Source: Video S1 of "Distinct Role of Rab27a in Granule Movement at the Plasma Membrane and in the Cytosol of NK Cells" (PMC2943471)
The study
The authors film lytic granules, the secretory compartments that hold cell-killing proteins, in unstimulated natural killer (NK) cells, and test what the small GTPase Rab27a and the cytoskeleton do to their distribution and movement. They use TIRF microscopy near the plasma membrane and spinning disc confocal microscopy deeper in the cell.

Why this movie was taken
It shows the TIRF view. The cells are NKL, a human NK cell line, stably expressing GFP-FasL, which labels lytic granules (bright spots on a dark background, greyscale). TIRF lights only about 200 nm above the coverslip, so the spots are granules close to the plasma membrane. Three panels: left, 'Fixed', paraformaldehyde-fixed cells; middle, labelled 'Wild-type', untreated live cells; right, 'Rab27a-KD', live cells with stable shRNA knockdown of Rab27a. 100 ms per frame, 200 frames; the printed clock runs from 0 to 19.9 s. Scale bar 3 µm. The paper does not say whether brightness is scaled equally across panels.

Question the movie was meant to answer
How do the number and behaviour of granules near the plasma membrane compare among the three conditions?

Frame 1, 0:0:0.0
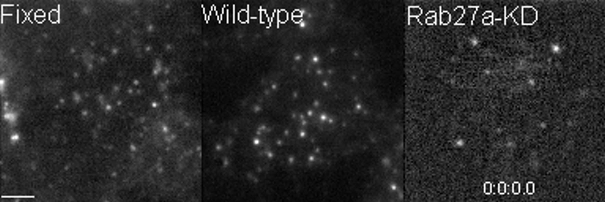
NK cells store perforin, granzymes and, in their membrane, FasL inside lytic granules, which are secretory lysosomes carried on microtubules and released when the cell meets a target. Between the microtubules and the plasma membrane lies cortical actin, where granules may be held or steered. In cytotoxic T cells, GTP-loaded Rab27a on the granule recruits effectors such as Munc13-4 and Slp proteins that tether it and ready it for fusion; patients lacking Rab27a (Griscelli syndrome type 2) kill poorly. These NKL cells are unstimulated, so the experiment asks whether Rab27a already brings or holds granules at the membrane at rest, and how freely they move there. Fixed cells set the floor for apparent motion.

At time zero, the wild-type cell already keeps a few dozen GFP-FasL granules within about 200 nm of its membrane, so reaching the cortex does not require a target. They are mostly separate, and their unequal brightness probably reflects differing depth and FasL load. The fixed sample holds a comparably large population. The knockdown cell shows only a handful of clear granules, as expected if Rab27a supports delivery or retention, although its grainy background means weak expression or poor contact could hide dim ones. Mobility cannot be judged yet.

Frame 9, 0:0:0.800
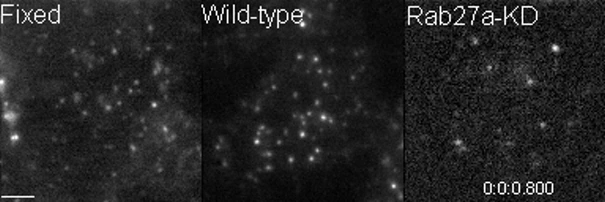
Live granules at the cortex are already shifting by about a tenth of a micrometre or more within 0.8 s, while those in the fixed sample keep their positions, so the live displacements are probably real. In the wild-type cell most granules stay near where they began, as if loosely held or caged by cortical actin or tethers. Exchange with the cell interior has begun too. Near the lower edge of the main group, a new granule emerges in place from 0.3 s and becomes clear by 0.7 s. It lies about 1.2 µm from an older neighbour that keeps its position and most of its brightness, so it probably rose toward the membrane rather than splitting off. On the flank, a bright granule loses about three quarters of its signal between 0.2 and 0.8 s while hardly moving sideways, probably retreating slightly deeper.

The knockdown cell still has only a handful of clear granules. One gains a dim companion less than 1 µm away by about 0.5 s, which persists. A granule rising into the TIRF zone or two overlapping granules separating would both look like this; fission is less likely. Losing Rab27a therefore does not bar every granule from the membrane, but this interval is too short, and the knockdown signal too noisy, to compare mobility with wild type.

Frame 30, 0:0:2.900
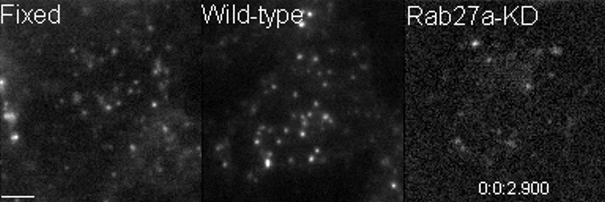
In the Rab27a-knockdown cell, the few granules at the cortex seem poorly held there, although their withdrawal can be reversed. The brightest keeps its signal until about 1.6 s, then dims to about half by 1.8 s and stays dim almost in place. A fainter granule lower in the cell fades by 1.2 s, then a spot of similar brightness returns within about 0.2 µm of the same place from 2.3 s, so it probably dipped and rose again. Movement by a fraction of the roughly 200 nm TIRF depth would explain both. Bleaching fits poorly, because one signal comes back and another granule near the top brightens from about 2.1 s, and no spreading GFP-FasL signal suggests fusion. Faint granules also emerge near the dimmed one around 1.8 to 2.2 s, one of them fading again by 2.9 s. Without Rab27a, granules probably still arrive but are less firmly tethered, though noise limits confidence.

The wild-type cell keeps most granules close to where they were, consistent with caging or tethering. Near the lower edge of its main group, the granule that emerged in the first second brightens further and looks elongated from about 2.2 s, probably because a second has moved alongside or beneath it, though a shift toward the membrane could contribute. Fixed granules hold their positions.

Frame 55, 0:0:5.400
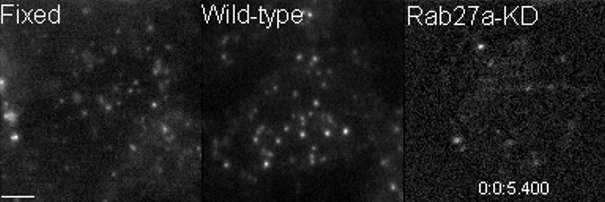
Wild-type granules are exchanging between the cortex and deeper cytoplasm even without a target. On the flank of the main group, two granules become prominent by 4.2 s, about 1 µm apart, the outer one first. The inner one then brightens and shifts roughly 0.6 µm back toward the group, while the outer one barely moves. They probably rose into the TIRF zone or slid in from a neighbouring granule that was dimming; they line up with it, as they might along a microtubule, but no track is visible. At the lower edge, a granule flares at 3.3 to 3.7 s, then gives way to two or three dim, close spots, more like clustered granules separating and receding than fusion, since no GFP-FasL cloud spreads. Another near the top is lost by 3.7 s.

In the knockdown cell, two clear granules and several dim ones persist throughout, the upper clear one drifting about half a micrometre, while the formerly brightest drifts about 0.8 µm and is lost by 4.3 s. Some granules can therefore stay at the cortex without normal Rab27a levels, and wild type also loses them. Those that stay wander further sideways than their wild-type counterparts, which fits looser holding. Fixed granules do not move.

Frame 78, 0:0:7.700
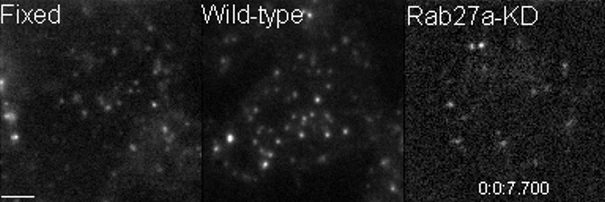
Wild-type granules can reach the cortex quickly and then stay, even with no target. On the flank of the main group, at a site nearly dark at 6.6 s, a very bright granule appears by 6.9 s and holds its place to 7.7 s, looking slightly broader by then. With no clear approach path along the membrane, it most likely rose from deeper cytoplasm, perhaps on a microtubule, before cortical actin or tethers caught it. A second granule joining it could explain the broadening. Nearby, the lower-edge granule brightens by 5.8 s and dims after about 7 s, while another small cluster brightens at 5.8 s, then disperses and mostly fades. No GFP-FasL cloud indicates fusion.

In the knockdown cell, the brightest granule elongates at 6.6 s and gains a lasting partner, about 0.9 µm away by 7.7 s, probably by separation of overlapping granules or a new arrival. Dim granules appear elsewhere as a lower one fades, so Rab27a loss leaves granules sparse but not excluded or immobile. Fixed granules stay put.

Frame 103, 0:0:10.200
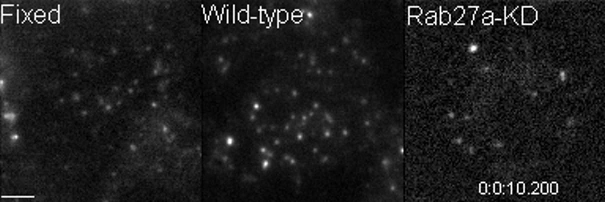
Without Rab27a, the few granules at the cortex are clearly mobile in the plane of the membrane. The pair noted earlier, 0.9 µm apart, stays together while its axis turns and its gap shrinks, with one brief widening at about 9.4 s. By 9.8 s the two have merged into one brighter spot that persists. Overlap below the resolution limit is enough to explain this; docking to each other or fusion between granules is possible but unproven. Pairing may reflect a shared microtubule or a physical link. A second granule brightens into a close doublet and drifts about half a micrometre, while a dim one appears near 8.5 s and is gone by 9.4 s. Over 0.6 s, a typical knockdown granule now shows several times the mean-square displacement of a wild-type one, as if less tightly held.

Wild-type granules remain far more numerous and mostly near their places. The very bright newcomer on the flank is still there, supporting capture. One central granule dims by about half by 8.1 s and further by 8.7 s, then partly recovers by 9.5 s, while another at the group's edge flares between 9.8 and 10.2 s, so movement in depth can be abrupt and reversible. Fixed granules hold still.

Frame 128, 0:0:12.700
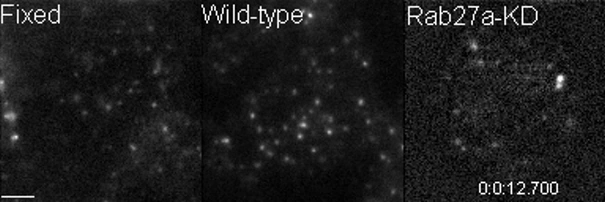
Granules near the membrane are held reversibly, with or without Rab27a. In the wild-type cell, the bright flank newcomer stays for about 5 s, then dims and looks stretched by 12.7 s, so my "capture" was only temporary. The lower-edge granule that flared also fades, and another bright granule on the group's edge is lost by about 11.4 s. Meanwhile a central granule brightens by 10.6 s, and others farther out do so later. This argues against simple bleaching and suggests exchange in depth that leaves the population about as large.

In the knockdown cell, the merged spot elongates into two lobes by 11.0 to 11.4 s before dimming, so its granules had probably overlapped or docked rather than fused. The other doublet tilts and dims, then brightens strongly by 12.2 s as it drifts roughly half a micrometre. Both members move together, suggesting a physical link or shared track, probably approaching the membrane. Fixed granules hold still.

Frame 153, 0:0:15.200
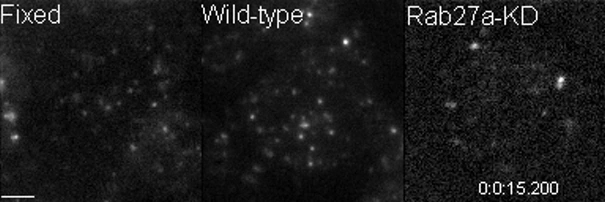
Granules of the wild-type cell keep turning over at the cortex, and this time one approaches gradually. Near the top, away from the main group, a faint granule brightens in steps from about 13 s to become the brightest by 15.2 s while hardly moving sideways. Its signal rises roughly sixfold. A slow move through much of the TIRF zone, probably a hundred nanometres or more, would explain this, unlike the abrupt newcomer at 6.9 s; a second granule arriving at the same spot could contribute. Another brightens at the cell's outer flank by 14.8 s. Meanwhile a bright granule on the group's edge fades by about 13.5 s, and several lower ones dim. The central cluster mostly stays, so residence time varies within one cell. No GFP-FasL cloud suggests fusion.

In the knockdown cell, the doublet persists almost in place, its members still paired, so it can hold at the cortex without normal Rab27a levels. The upper granule briefly resolves into a compact spot beside a diffuse one at 14.4 s, probably two overlapping granules at different depths. A dim granule drifts about 0.7 µm and brightens, while others fade. Fixed granules hold still.

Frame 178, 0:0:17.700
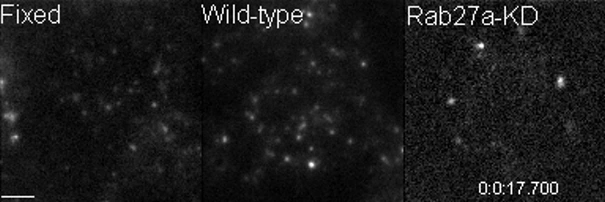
The wild-type granule that approached the membrane slowly now leaves it abruptly. The upper granule that brightened over about 2 s is still bright at 15.7 s, mostly dimmed at 15.8 s and gone by 15.9 s. Rapid withdrawal, perhaps by a motor after a tether let go, would explain this. Neither a flash nor a spreading GFP-FasL cloud accompanies the loss, and the signal around the site falls with it, so fusion is unlikely. Meanwhile, a granule at the group's lower edge, already rising, brightens strongly at about 16.4 s, when it looks elongated, and then becomes compact and stays bright, probably through approach to the membrane, overlap with a second granule, or both. The central cluster largely persists but rearranges: its bright, flat spot dims and gives way from about 16.3 s to a slanting row roughly 1 µm long, probably granules lining up along a common track, although a tubular compartment would look the same.

In the knockdown cell, the upper pair's compact member brightens and shifts about half a micrometre beside its diffuse partner. A dim pair on the flank separates to about 0.8 µm by 16.0 s; one member is then lost while the other later brightens, so those two are not firmly linked. Another granule sharpens near the top at 17.3 s and blurs by 17.7 s. Scarcity and the wandering of those few granules, not immobility, distinguish this cell. Fixed granules hold still.

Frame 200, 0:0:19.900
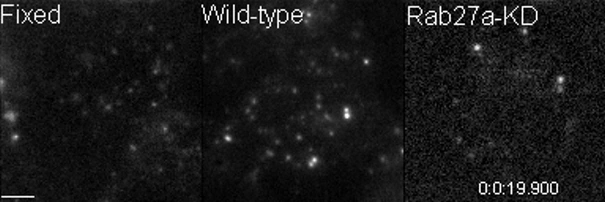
In the wild-type cell, granules also reach the cortex as a pair. On the flank of the main group, where only a faint haze lay at 17.7 s, two dim granules about 1 µm apart appear by 18.1 s. By 18.4 s a very bright elongated spot occupies the site; its axis turns until two lobes about 0.5 µm apart resolve by 19.5 s. The pair probably converged while moving toward the membrane, perhaps on one microtubule. The bright lower-edge granule first loses nearly half its signal by 18.8 s, then brightens again, and from 19.2 s it elongates into two lobes about 0.5 µm apart, so a second granule has probably joined it or emerged from beneath it. Both pairs persist, without a spreading GFP-FasL cloud.

In the knockdown cell, the flank doublet opens to about 0.8 µm, another granule fades by 19.2 s, and one near the top sharpens by 19.2 s. Pairing and exchange in depth thus survive Rab27a depletion. Fixed granules hold still. Overall, Rab27a probably supports both how many granules populate the cortex and how firmly they are held there: across the movie, knockdown granules cover roughly twice the distance of wild-type ones in a second. One cell per condition and unknown brightness scaling limit this.

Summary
Resting NK cells keep lytic granules at the cortex, ready for a target, and exchange them with deeper cytoplasm. The wild-type cell holds a few dozen GFP-FasL granules within about 200 nm of the membrane throughout. Most central ones shift only about a tenth of a micrometre in a second, as if caged by cortical actin or tethers, while others turn over. One appears within 0.3 s by 6.9 s and stays bright for about 5 s; another brightens gradually from 13 s and vanishes within 0.2 s by 15.9 s; a bright pair reaches the flank by 18.4 s. Motor-driven movement and reversible tethering would explain this, but neither is visible. I saw no spreading GFP-FasL cloud, so nothing indicates secretion. The Rab27a-knockdown cell has only about a dozen detectable granules, yet they too arrive, fade and drift, and they wander further than wild-type ones. Two merge into one spot at 9.8 s that elongates again by 11.4 s. Fixed granules keep their places and only dim slowly, probably by bleaching, so the live movements and abrupt intensity changes are real.

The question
The movie answers partly. In number, the wild-type cell has about three times more detectable granules than the knockdown cell (roughly 37 against 12 at equal noise), and the fixed sample lies nearer to wild type. This fits Rab27a promoting delivery to, or retention at, the cortex. The knockdown panel is over three times noisier, though; if that reflects stretched brightness, dim granules hidden in the noise could account for much of the gap. In behaviour, fixed granules show no movement beyond measuring error. Both live cells move and exchange granules, and the knockdown granules move more: a typical mean-square displacement over 1 s is about 0.05 µm² against 0.01 µm² in wild type, or roughly twice the distance, a difference that noise and crowding do not explain. Weaker tethering without Rab27a would produce both fewer and looser granules. In mouse cells lacking Rab27a, granules are likewise not seen docked at the membrane (PMC9088006). One cell per condition cannot show that the difference is general; tracking many cells would.

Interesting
1. Granules often travel or sit in pairs, in wild type (18.4 to 19.9 s) and knockdown (the doublet, 8.5 to 19.9 s). They may share a microtubule or be physically linked. In wild type a central group also forms a row about 1 µm long from 16.3 s. Moderately sure of the pairing, unsure of the cause. Two-colour TIRF with labelled microtubules, nocodazole, and comparison with chance proximity would test it.

2. Some granules persist despite Rab27a depletion: one on the lower flank of the knockdown cell stays within roughly half a micrometre for the whole movie, while most others wander. Residual Rab27a, Rab27b or actin caging could hold it. Fairly sure of the persistence. Blotting, double knockdown and actin disruption with latrunculin would separate these.

3. Wild-type residence looks uneven: much of the central cluster persists while flank granules come and go, some within a second or two. Cortical actin density or tether number could vary locally. Tentative, because granules can swap unnoticed. Dwell-time maps alongside labelled F-actin and Munc13-4 would test it.

